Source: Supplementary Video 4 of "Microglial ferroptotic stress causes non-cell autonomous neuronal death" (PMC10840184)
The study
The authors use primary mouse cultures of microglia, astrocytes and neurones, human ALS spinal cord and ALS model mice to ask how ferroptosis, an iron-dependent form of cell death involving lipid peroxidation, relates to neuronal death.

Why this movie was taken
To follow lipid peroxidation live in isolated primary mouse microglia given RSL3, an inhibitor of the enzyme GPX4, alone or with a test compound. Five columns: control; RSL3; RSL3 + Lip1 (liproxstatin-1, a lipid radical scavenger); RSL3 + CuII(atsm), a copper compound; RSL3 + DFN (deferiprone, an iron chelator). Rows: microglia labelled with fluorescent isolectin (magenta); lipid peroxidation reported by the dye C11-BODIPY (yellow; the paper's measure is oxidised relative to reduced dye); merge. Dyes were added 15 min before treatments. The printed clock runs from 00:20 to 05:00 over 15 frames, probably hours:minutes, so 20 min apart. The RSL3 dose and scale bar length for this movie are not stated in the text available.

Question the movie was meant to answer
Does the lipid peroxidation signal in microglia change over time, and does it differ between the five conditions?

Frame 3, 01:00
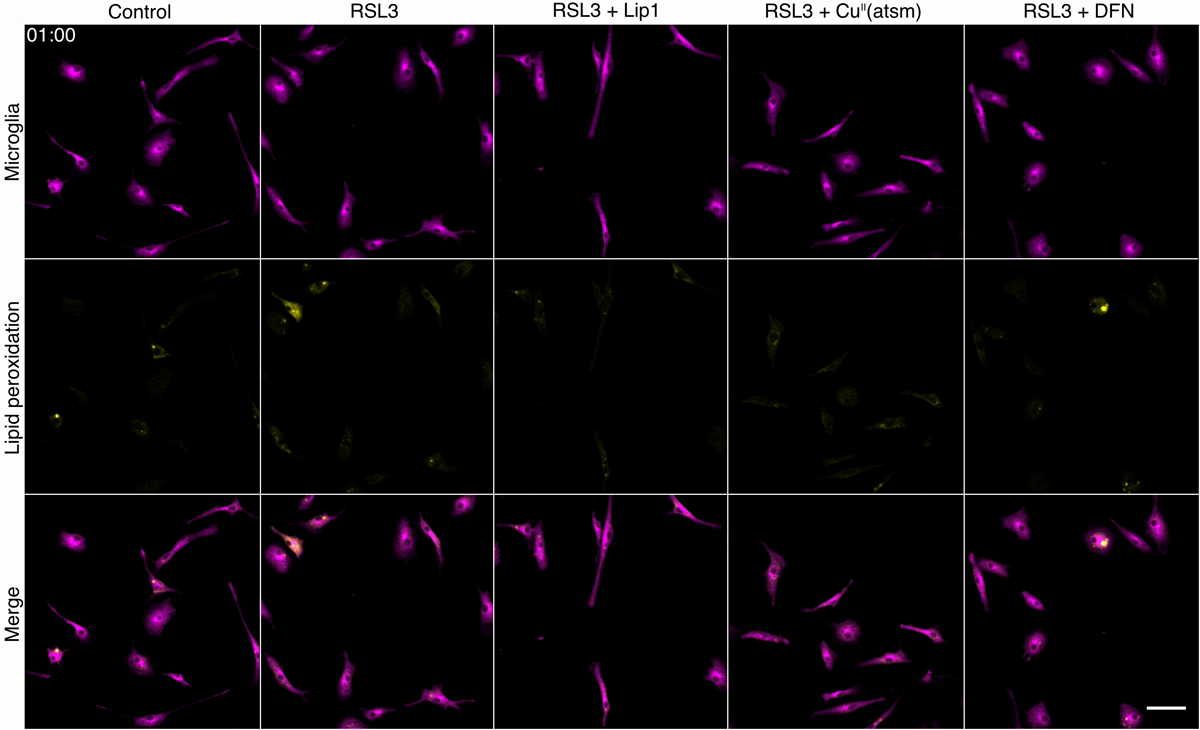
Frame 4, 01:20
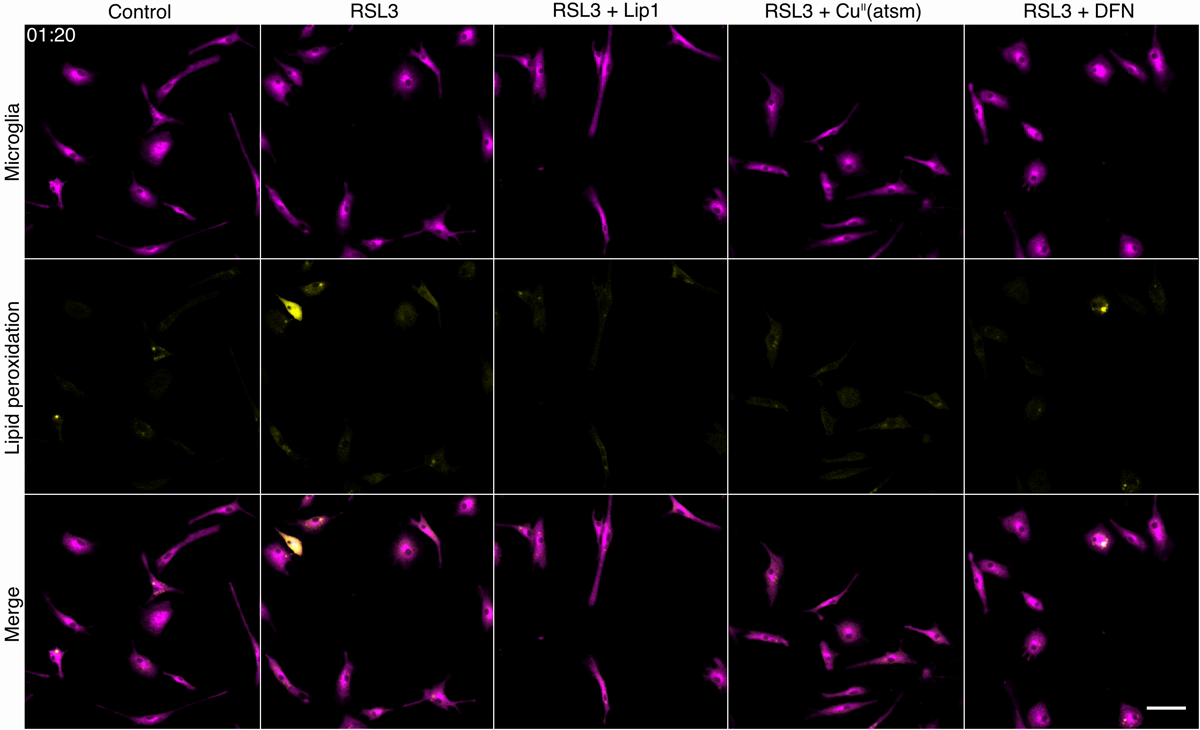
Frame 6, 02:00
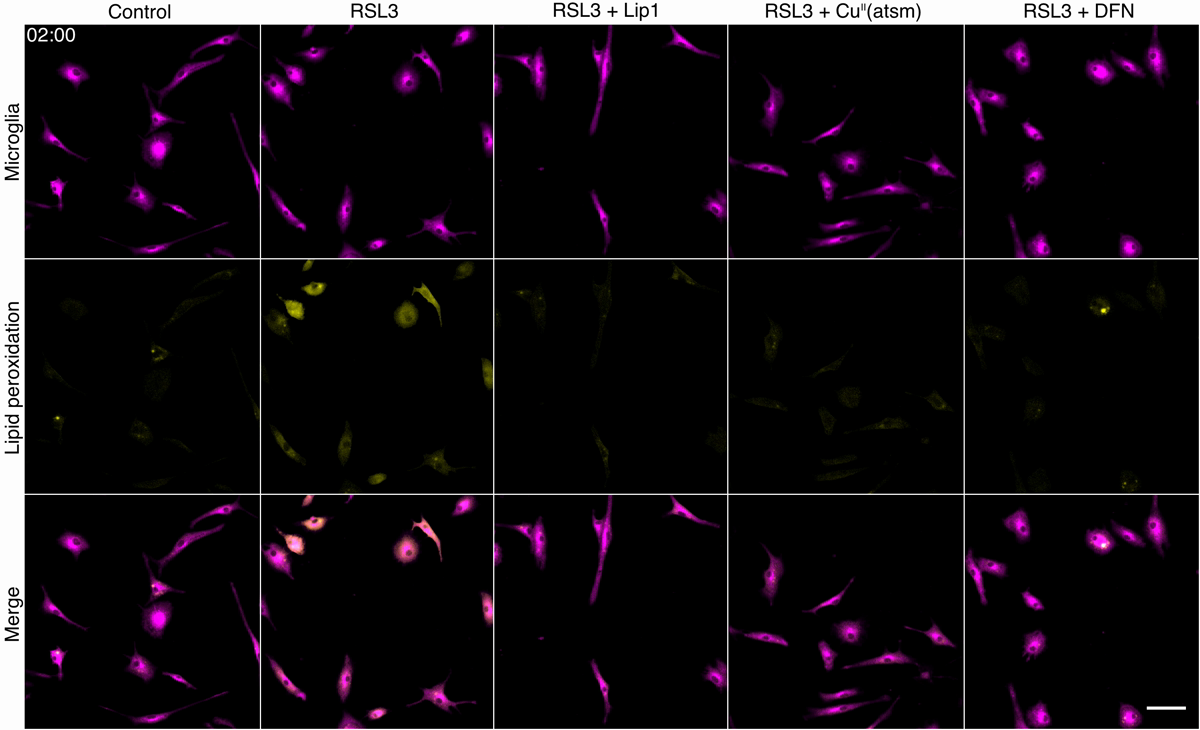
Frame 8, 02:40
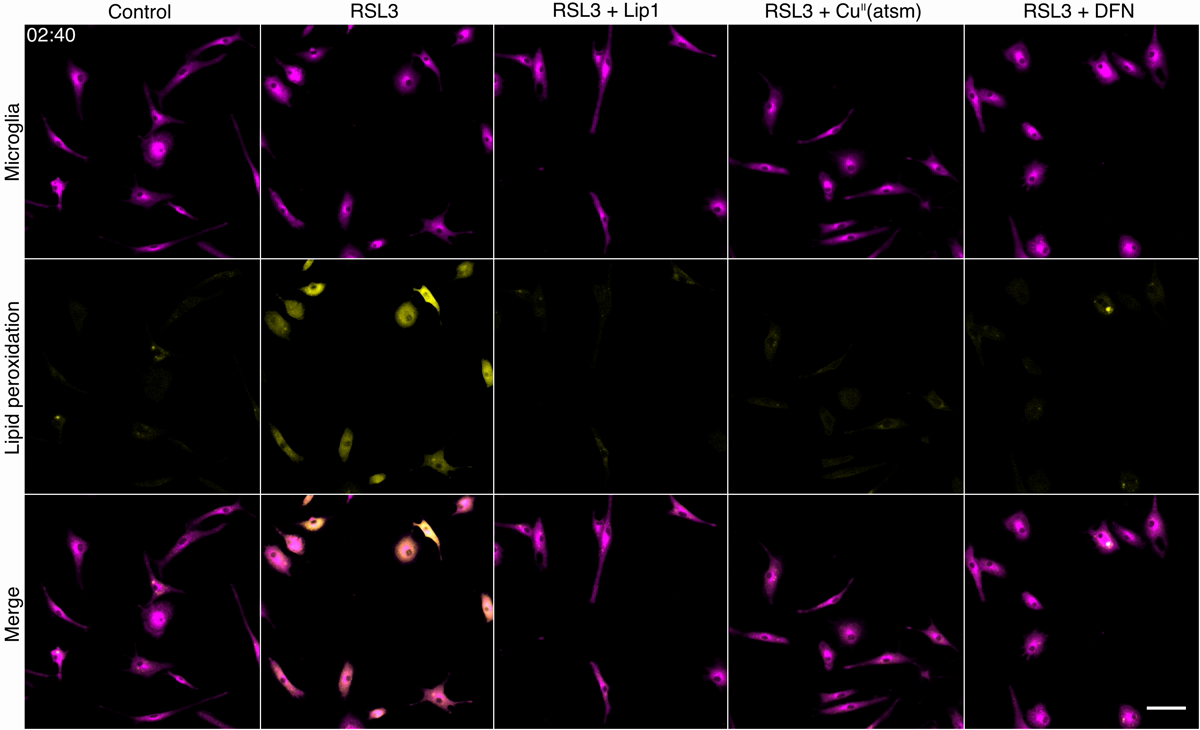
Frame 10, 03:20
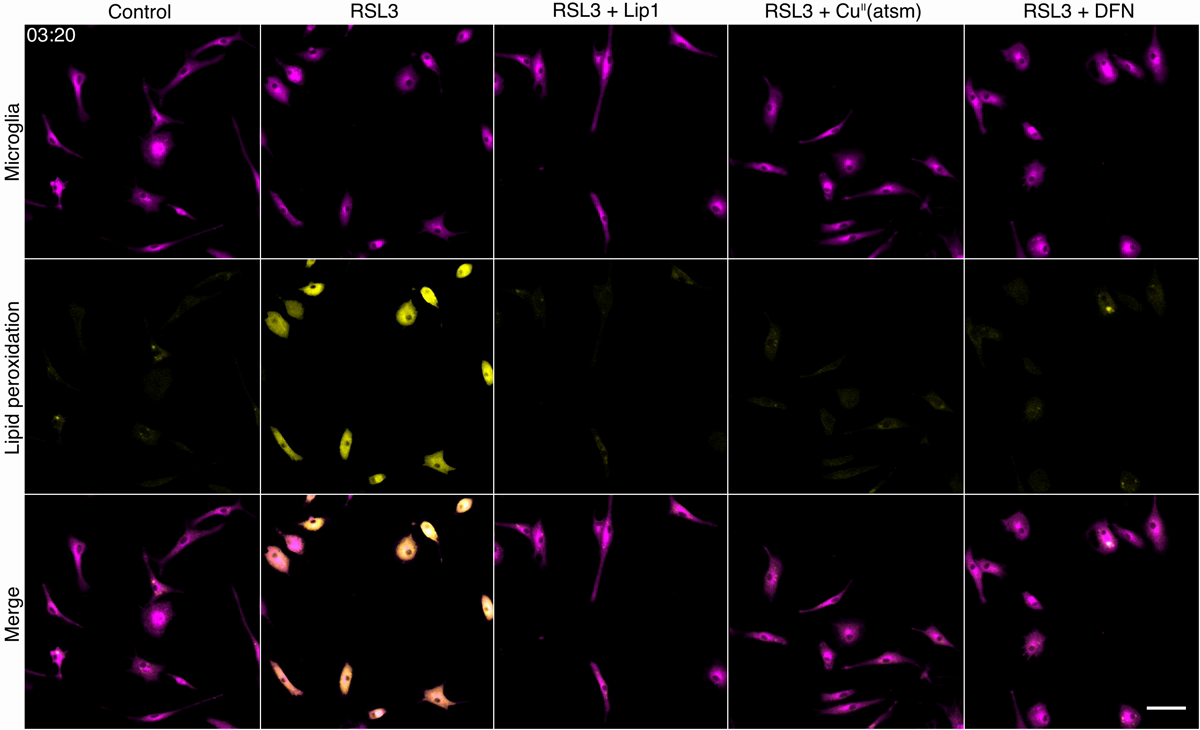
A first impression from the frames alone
Touching RSL3 microglia ignite hours apart, with no visible spread by contact. Frames: one cell surges at 01:00-01:20 and peaks near 01:40. The flat cell touching it stays dim, rises slowly from about 02:00 and nears the display ceiling only around 04:00-04:20. More distant cells rise before it. Known: ferroptosis is reported to spread as waves in some other cell types. Inference: here each microglial cell seems to cross its own threshold, set by iron, lipid or antioxidant reserve, and contact with a heavily oxidised and probably failing neighbour does not trigger it.

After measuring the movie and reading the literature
Neighbouring microglia oxidise hours apart under RSL3
When RSL3 was added to a dish of microglia, one cell's lipids oxidised nearly two hours before those of the cell it briefly touched; the order among the 12 cells scored showed no visible spread, but one touching pair is too few to rule out spread by contact.

The claim that contact does not trigger oxidation cannot be tested in this movie. There is one touching pair, every cell is drugged, and the statistics are weak: simulated contact coupling was found in 31% of trials and a wave at the published 5.5 um/min in 28%, although a slow 1 um/min wave was always found.

The observation itself is real. RSL3 disables GPX4, which removes lipid peroxides. Cell A climbs from 53 to 215 display units between 01:00 and 01:40, then falls and loses its dark nuclear outline, as a leaking cell would (leakage is inferred). Its neighbour B is at 10 when A peaks, reaches 50 about 106 minutes after A did, and finally saturates, so it was not unlabelled. The pair comes within about one pixel near 01:40 and is apart before and after; 'touching' is brief and at the resolution limit.

The simplest account is that cells under shared drug exposure proceed on their own schedules. B's timing lies among three distant slow cells, H, I and K, and its acceleration after A collapses is no greater than that of four distant cells. Over the 12 cells, onset is unrelated to distance. A is the outlier: 8 of the 11 other cells lag it by an hour or more, so most possible neighbours would look late.

Several results do not help this reading. B rises after A, as delayed transfer would require. B is brighter on the side facing A, strongest near contact; yet unfiltered asymmetry predates A's surge and three cells without an ignited neighbour there show similar gradients. Without A, the three closest pairs differ by 24 minutes against 29 by chance, a non-significant lean toward coupling. A cruder detector gave borderline distance order (p 0.05). Nothing measures iron, lipid or glutathione, so the proposed threshold is untested; larger cells igniting later is only a lead.

Three of three scoreable mixed-glia movies show staggered ignition without detectable distance order, by a weak detector. The touching event could not be tested there.

The passages, figures and legends examined report no per-cell timing; the image of Supplementary Fig. 11e could not be opened. The literature anticipates the pattern: GPX4 inhibitors often lack the ordered spread seen with glutathione depletion, though RSL3 spread in one line, and the response to acute inhibition is described as heterogeneous and largely cell-autonomous. What remains is a small example in primary microglia. A decisive test would induce single microglia beside untreated ones.

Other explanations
1. Delayed contact transfer A to B (about 20%). For: B rises as A collapses at closest approach; B is brighter on the side facing A (yellow/magenta near:far 1.82 and 2.06 at frames 5-6, 1.0 by frame 13; puncta-filtered gradient strengthens from 1.24 at frame 2 to 1.81 at frame 6, pointing toward A). Against: unfiltered asymmetry is already 1.86 at frame 2, before A surges; 3 other cells (D, E, F) have comparable or larger gradients in nearly the same direction with no ignited neighbour there; distant cells accelerate together with B. Published contact spread also has a delay.
2. Fast diffusible or field-wide signal synchronising the bulk near 02:00 (about 10%). For: most cells accelerate at frame 6; my tests have little power for fast signals. Against: shared drug exposure and clipping at low intensity explain it equally well.
3. Dye loading, rounding or display effects (about 5%). For: reduced-dye channel absent, cells shrink as they brighten (B area 603 to 288 px). Against: B saturates; lectin is similar in A and B (89 and 103 at frame 5).

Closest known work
Nearest: PMC11639682 (opened in passages), Co et al., Nature 2024. Same: ordered death after xCT suppression, order absent after GPX4 inhibition in some of the lines tested (RSL3 in U-2 OS, A549). Differs: human lines, death timing. It also speaks the other way: RSL3 did spread in RPE cells.
- PMC13440254 (opened in passages), review: class II (GPX4) inhibitors do not give long-range propagation; localised spread is possible.
- PMC13503882 (opened in passages), perspective: acute GPX4 inhibition gives a heterogeneous, largely cell-autonomous response; threshold varies among cells.
- PMC11947162 (opened in passages), Roeck et al.: lipid peroxidation spreads with a delay to undrugged neighbours through close contacts. Differs: only donor cells induced.
- PMC7644276 (Riegman 2020): not available. PMC8557003 (microglia and RSL3): seen in search only.
Left as new: only an example in primary mouse microglia, one field, 12 cells.

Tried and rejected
- Near-side brightening in B as proof of transfer: not accepted; unfiltered asymmetry predates A's surge and D, E, F share the direction. It is not disproved either.
- B's rise needing A's collapse: not supported.
- Close-pair lag test: 5 closest pairs 45 min, shuffled 37 (p 0.74); without A, 3 pairs 24 against 29 (p 0.35); power 31%.
- Distance order in other movies: none (Mantel p 0.47-0.76), weak detector; same detector on the main movie p 0.05.
- Glare from A: background beside A is 0 after clipping at frame 5, so large glare is unlikely.
- Dye-poor neighbour: rejected, B reaches 250.

